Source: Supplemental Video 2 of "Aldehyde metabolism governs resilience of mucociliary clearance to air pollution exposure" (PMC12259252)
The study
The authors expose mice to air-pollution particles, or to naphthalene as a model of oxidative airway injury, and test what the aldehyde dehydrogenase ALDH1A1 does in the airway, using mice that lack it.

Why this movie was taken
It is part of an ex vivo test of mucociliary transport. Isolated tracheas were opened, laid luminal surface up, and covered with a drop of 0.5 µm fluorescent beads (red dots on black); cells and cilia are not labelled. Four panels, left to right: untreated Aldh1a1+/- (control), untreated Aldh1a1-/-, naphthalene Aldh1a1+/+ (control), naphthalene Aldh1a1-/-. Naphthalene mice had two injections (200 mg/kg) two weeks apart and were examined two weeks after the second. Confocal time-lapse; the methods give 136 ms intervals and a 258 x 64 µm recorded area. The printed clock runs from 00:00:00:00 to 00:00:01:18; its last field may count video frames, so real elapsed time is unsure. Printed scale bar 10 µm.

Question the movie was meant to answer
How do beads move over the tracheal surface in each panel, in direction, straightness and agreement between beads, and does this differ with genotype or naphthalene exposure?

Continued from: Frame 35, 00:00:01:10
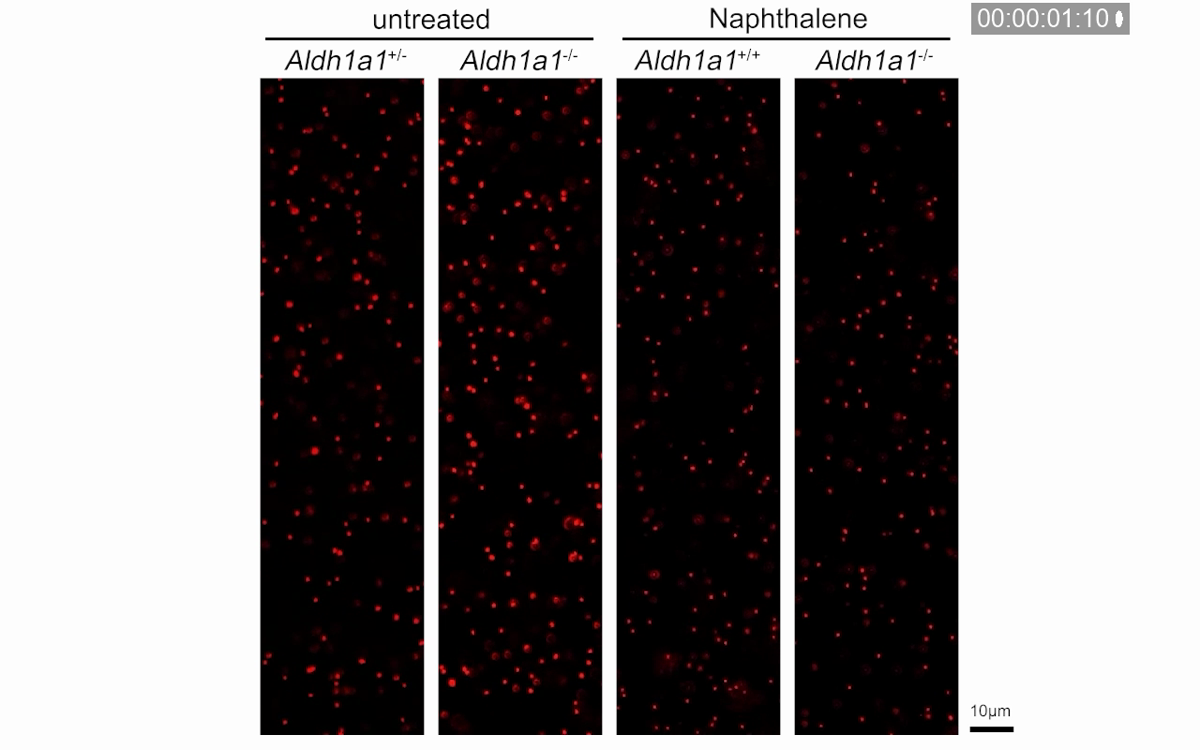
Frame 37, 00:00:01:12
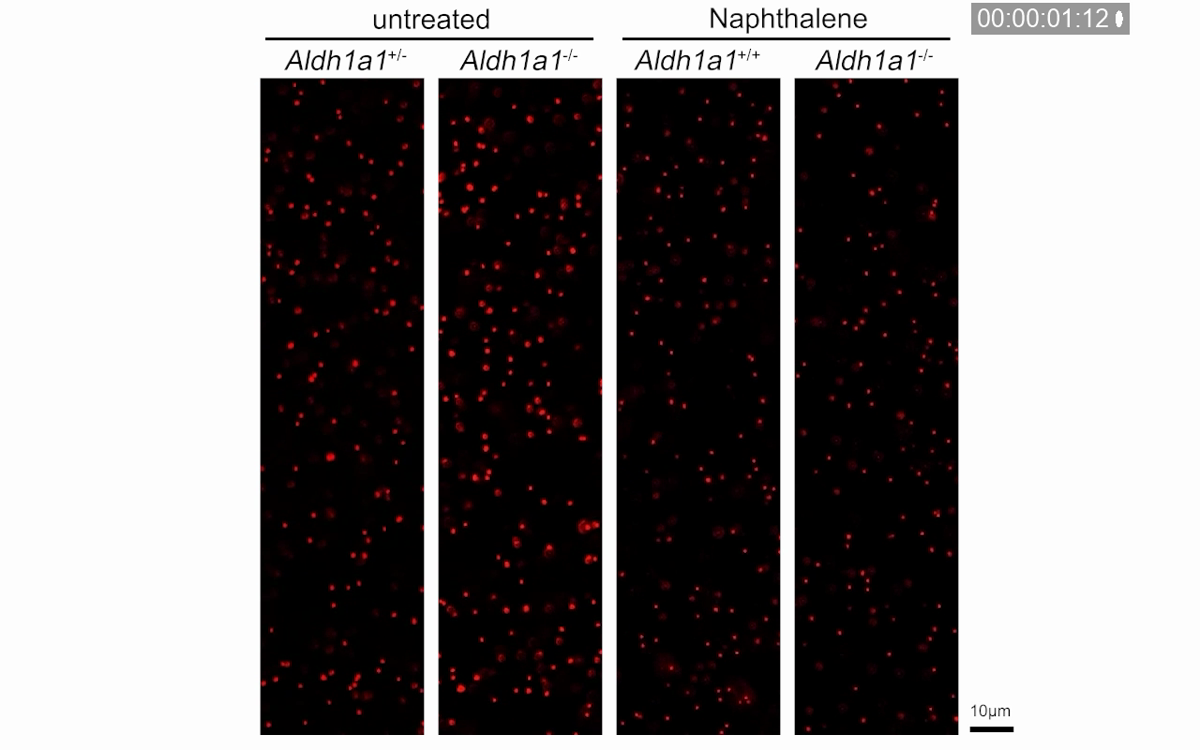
The untreated Aldh1a1+/- epithelium still drives one coherent stream: a bright mid-field bead, a small cluster above it and a lower pair advance about a tenth to a ninth of the panel width, on the same slight diagonal. The motion is spread across both clock counts, so the previous short step did not mark a lasting loss of drive.

Untreated Aldh1a1-/- tissue carries its near-vertical file by about a twelfth, and a lower blurred cluster by nearer a fourteenth. Neighbours share a heading, so alignment holds, with modestly slower transport at this site. Naphthalene-exposed control beads cover about a fifteenth to a tenth on their steeper diagonal, but two large blurred spots near the lower end stay exactly where they have been since the start, while beads pass them. They are probably fixed material, such as debris held in mucus or autofluorescent cells, so they need not mean weak cilia; they also show that this field is not drifting bodily.

Most naphthalene Aldh1a1-/- beads shift less than a twenty-fifth, mainly toward the same side; a short vertical trio keeps its spacing. That shared creep fits weak net flow or bulk drift better than independent jitter.

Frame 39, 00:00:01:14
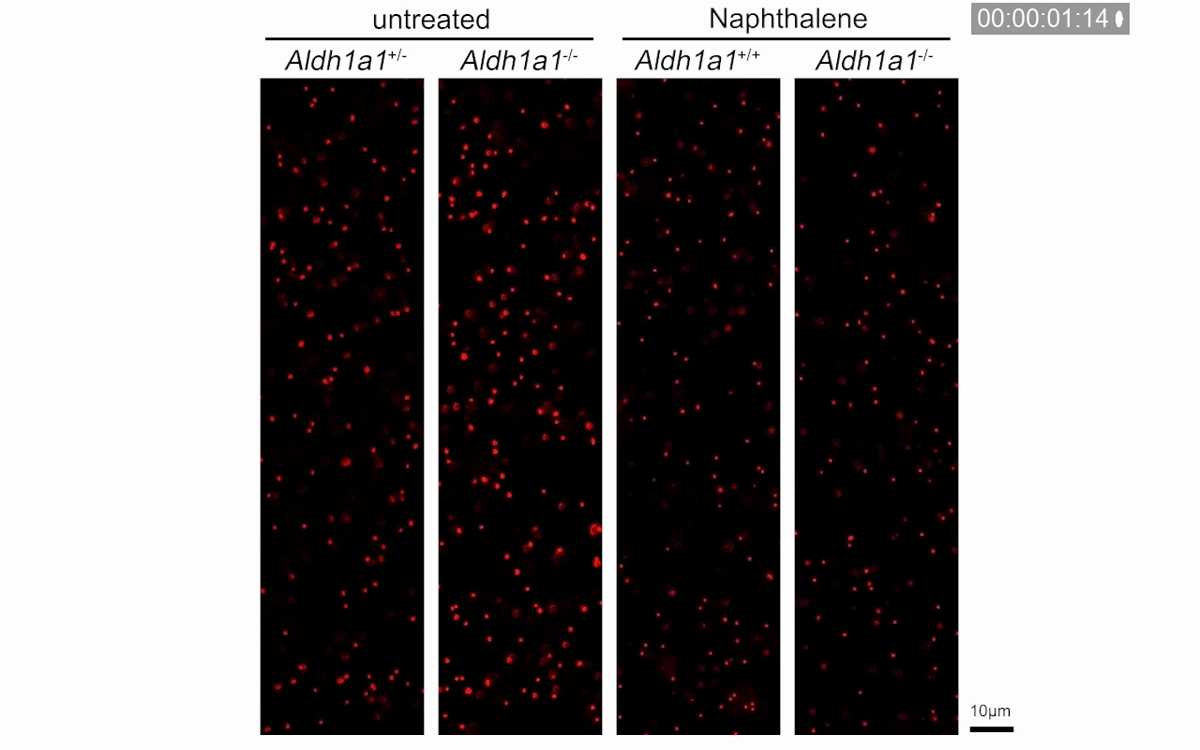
The untreated Aldh1a1+/- epithelium still drives one coherent stream: a bright mid-field bead advances about a tenth of the panel width, in similar amounts over both clock counts, and a row above it covers about an eleventh. A bead between them lags at nearly a fifteenth but shares the slight diagonal, so the surface still imposes one direction while speeds differ locally.

Untreated Aldh1a1-/- tissue carries a stacked mid-field pair by about an eighteenth, and a tight group and a blurred lower cluster by about a fifteenth to a twelfth. Transport thus stays directed but somewhat slower at this site.

Naphthalene-exposed control beads cover typically about a fifteenth, the faster ones an eleventh, on their steeper diagonal. The two large blurred spots near the lower end do not move, which favours fixed or mucus-held material amid otherwise continuing clearance.

Most naphthalene Aldh1a1-/- beads shift less than a thirtieth, the large majority toward the usual side. Net drive remains minimal, and its cause is still unresolved.

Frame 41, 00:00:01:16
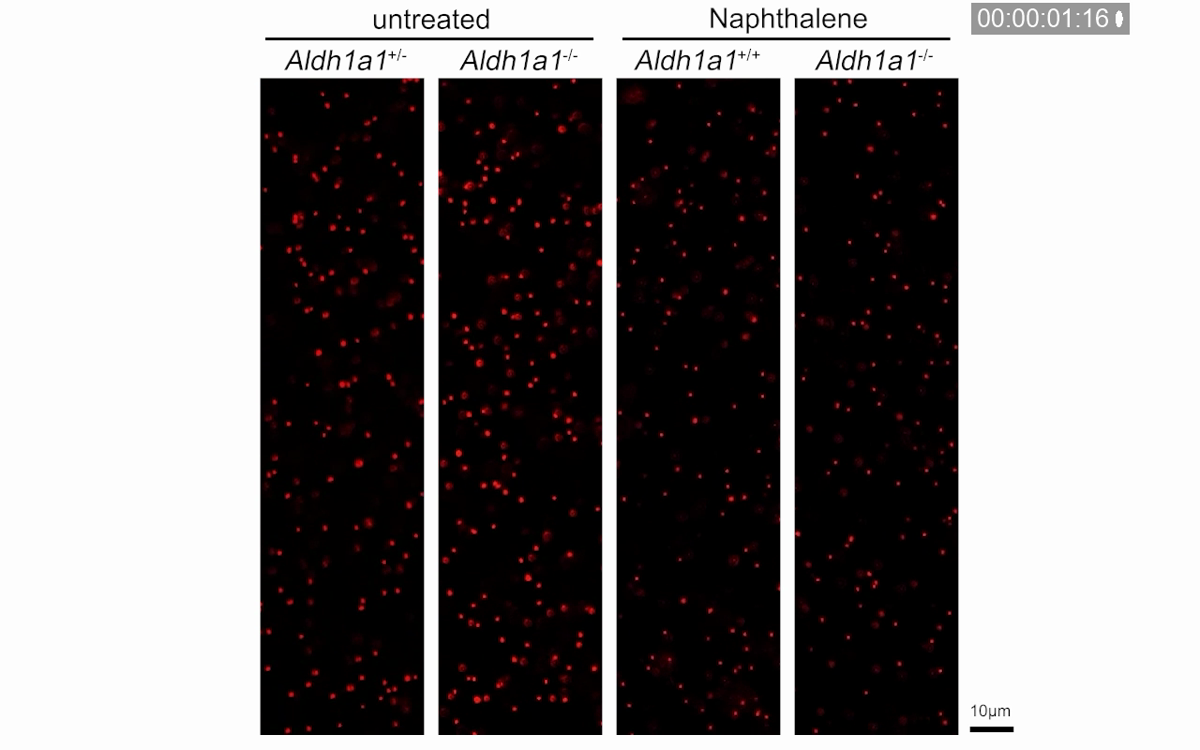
The untreated Aldh1a1+/- epithelium still drives one coherent stream: a bead above mid-field advances about a ninth of the panel width and a bright bead below it about a twelfth, on the same slight diagonal. Most motion falls in the second clock count in all four panels, so this late surge looks like playback timing, not a change in ciliary drive.

Untreated Aldh1a1-/- tissue carries a mid-field bead by about an eleventh and a lower group by about a sixteenth. Direction thus holds without the enzyme, and the faster bead nearly reaches the heterozygote's pace.

Naphthalene-exposed control beads cover about a thirteenth, and nearer a tenth around mid-field, on their steeper diagonal. The large blurred spots near the lower end remain fixed, strengthening the case for locally held material amid continuing clearance.

Most naphthalene Aldh1a1-/- beads shift less than a thirtieth, nearly all toward the usual side, and their creep swells in the second clock count as in the other panels. This small but steady motion leaves net transport minimal, whether from weak or misaligned cilia or from mucus trapping.

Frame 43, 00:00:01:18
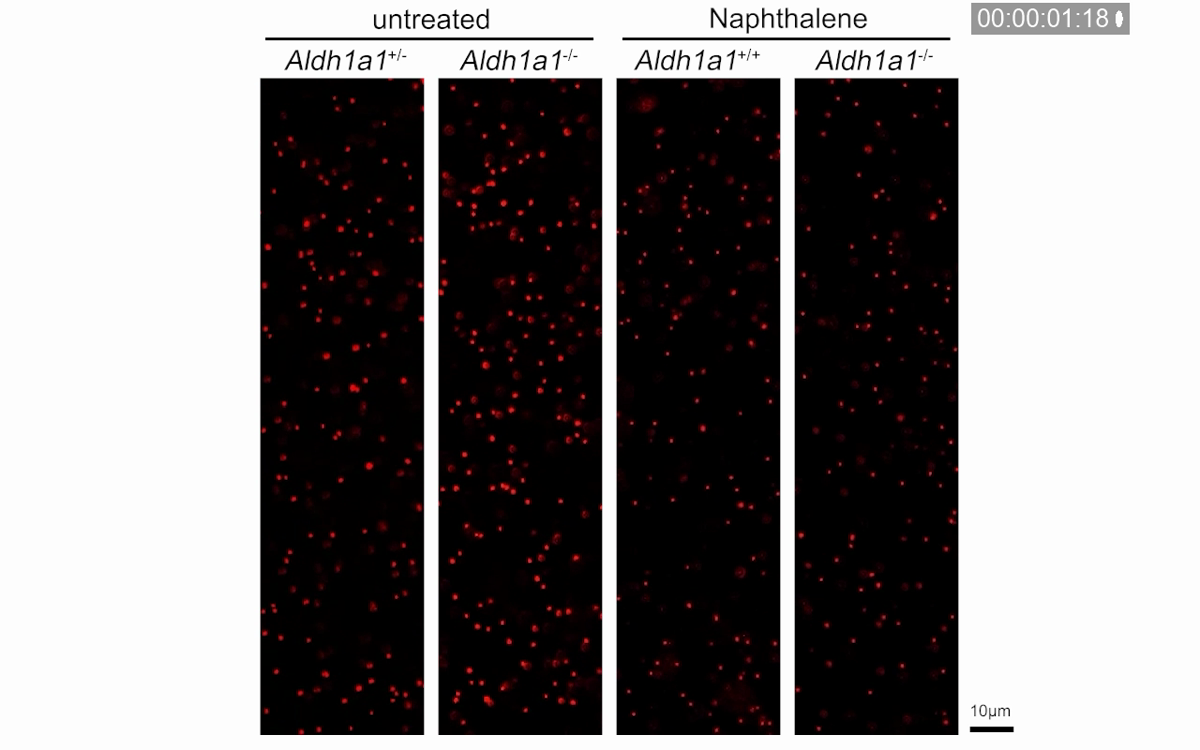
The untreated Aldh1a1+/- epithelium ends the movie still driving one coherent stream, but with a short step: a bright mid-field bead and a cluster above it advance about a fifteenth to a twentieth of the panel width. All four panels shorten together, so timing explains most of this. Allowing for step length, the heterozygote's beads are nonetheless about a fifth slower than at the start, while the other moving panels held their pace; a slow change in its flow or focal height could do this. Untreated Aldh1a1-/- tissue keeps its shared heading at about a thirtieth to a fifteenth, so aligned transport persists without the enzyme, though slower at this site.

Naphthalene-exposed control beads cover about a twenty-fifth to a fourteenth on their steeper diagonal. A large blurred object near the upper end travels with them, while the lower ones stay fixed, which supports local trapping amid working clearance.

Most naphthalene Aldh1a1-/- beads shift less than a fortieth. Across the movie, transport stayed minimal only where injury and enzyme loss coincided. That fits impaired repair of ciliated cells, perhaps through aldehyde damage or reduced retinoic acid, but mucus trapping or an unrepresentative field remains possible.

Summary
Multiciliated tracheal cells move fluid when aligned cilia beat in coordination, so the beads report the net flow of many unlabelled cells. In untreated Aldh1a1+/- tissue this flow stayed coherent from 00:00:00:02 to 00:00:01:18, usually carrying beads a sixteenth to a seventh of the panel width per noted interval. Untreated Aldh1a1-/- tissue kept a similar heading at about three-fifths of that pace early and about three-quarters later, partly because the heterozygote slowed by about a fifth. Its whole field briefly slowed and veered around 00:00:00:14, probably from specimen movement. After naphthalene, control tissue carried beads along a steeper diagonal at about three-fifths to three-quarters of the heterozygote's pace, like untreated Aldh1a1-/-.

Naphthalene Aldh1a1-/- beads moved about a seventh as far as the heterozygote's. From the first interval most crept toward one side: hardly at all at the upper end, and at about a fifth of the heterozygote's pace at the lower end. Step lengths rose and fell together in all four panels, so they reflect playback. The pattern fits faulty repair of ciliated cells after injury, perhaps from aldehyde damage or reduced retinoic acid, but neither cells nor cilia are visible.

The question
The movie answers this partly. Flow direction and agreement are clear: beads travel in parallel, nearly straight paths in both untreated panels and, with a gradual turn, in the naphthalene control. Only the naphthalene Aldh1a1-/- field almost lacks transport, and its bead paths are more tortuous. The contrast is visible from 00:00:00:02 and holds at 00:00:00:10, 00:00:00:21, 00:00:01:08 and 00:00:01:18. In these fields, enzyme loss alone or injury alone goes with modestly slower but directed flow.

One field per condition cannot establish a genotype effect. In the study's other bead movies, control fields differ in speed, vehicle-treated Aldh1a1-/- tissue matches its heterozygote, and a naphthalene field given only vehicle also nearly lacks flow, so modest differences here should not be credited to genotype. Absolute speed is unsafe because the clock is uncertain and the scale bar implies a narrower field than the methods state. The movie cannot distinguish missing, misaligned or weak cilia from abnormal mucus.

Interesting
1. Naphthalene Aldh1a1-/- beads creep together, at a rate that would carry mid-to-lower ones a third to nearly half the panel width over the movie, while the uppermost barely drift. This gradient argues against uniform stage drift and suggests a few active cilia or flow from a neighbouring area (high confidence in the drift, low in its cause). Imaging cilia with beads, and repeating with beating blocked, would separate them.

2. Two large, dim spots near the lower end of the naphthalene control stay in place from 00:00:00:00 to 00:00:01:18 while beads pass. They may be mucus-bound aggregates or autofluorescent cells (high confidence they are stationary, low in identity). Mucin staining and a bead-free control would help.

3. Flow heading turns along the naphthalene control field throughout the movie, from nearer the short axis at the upper end to nearer the long axis at the lower end. Repaired ciliated cells may differ slightly in polarity, or the flow may bend around inactive patches (high confidence in the turn, low in its cause). Basal-foot orientation and ciliated-cell maps, registered to bead tracks and compared with untreated tissue, would test this.

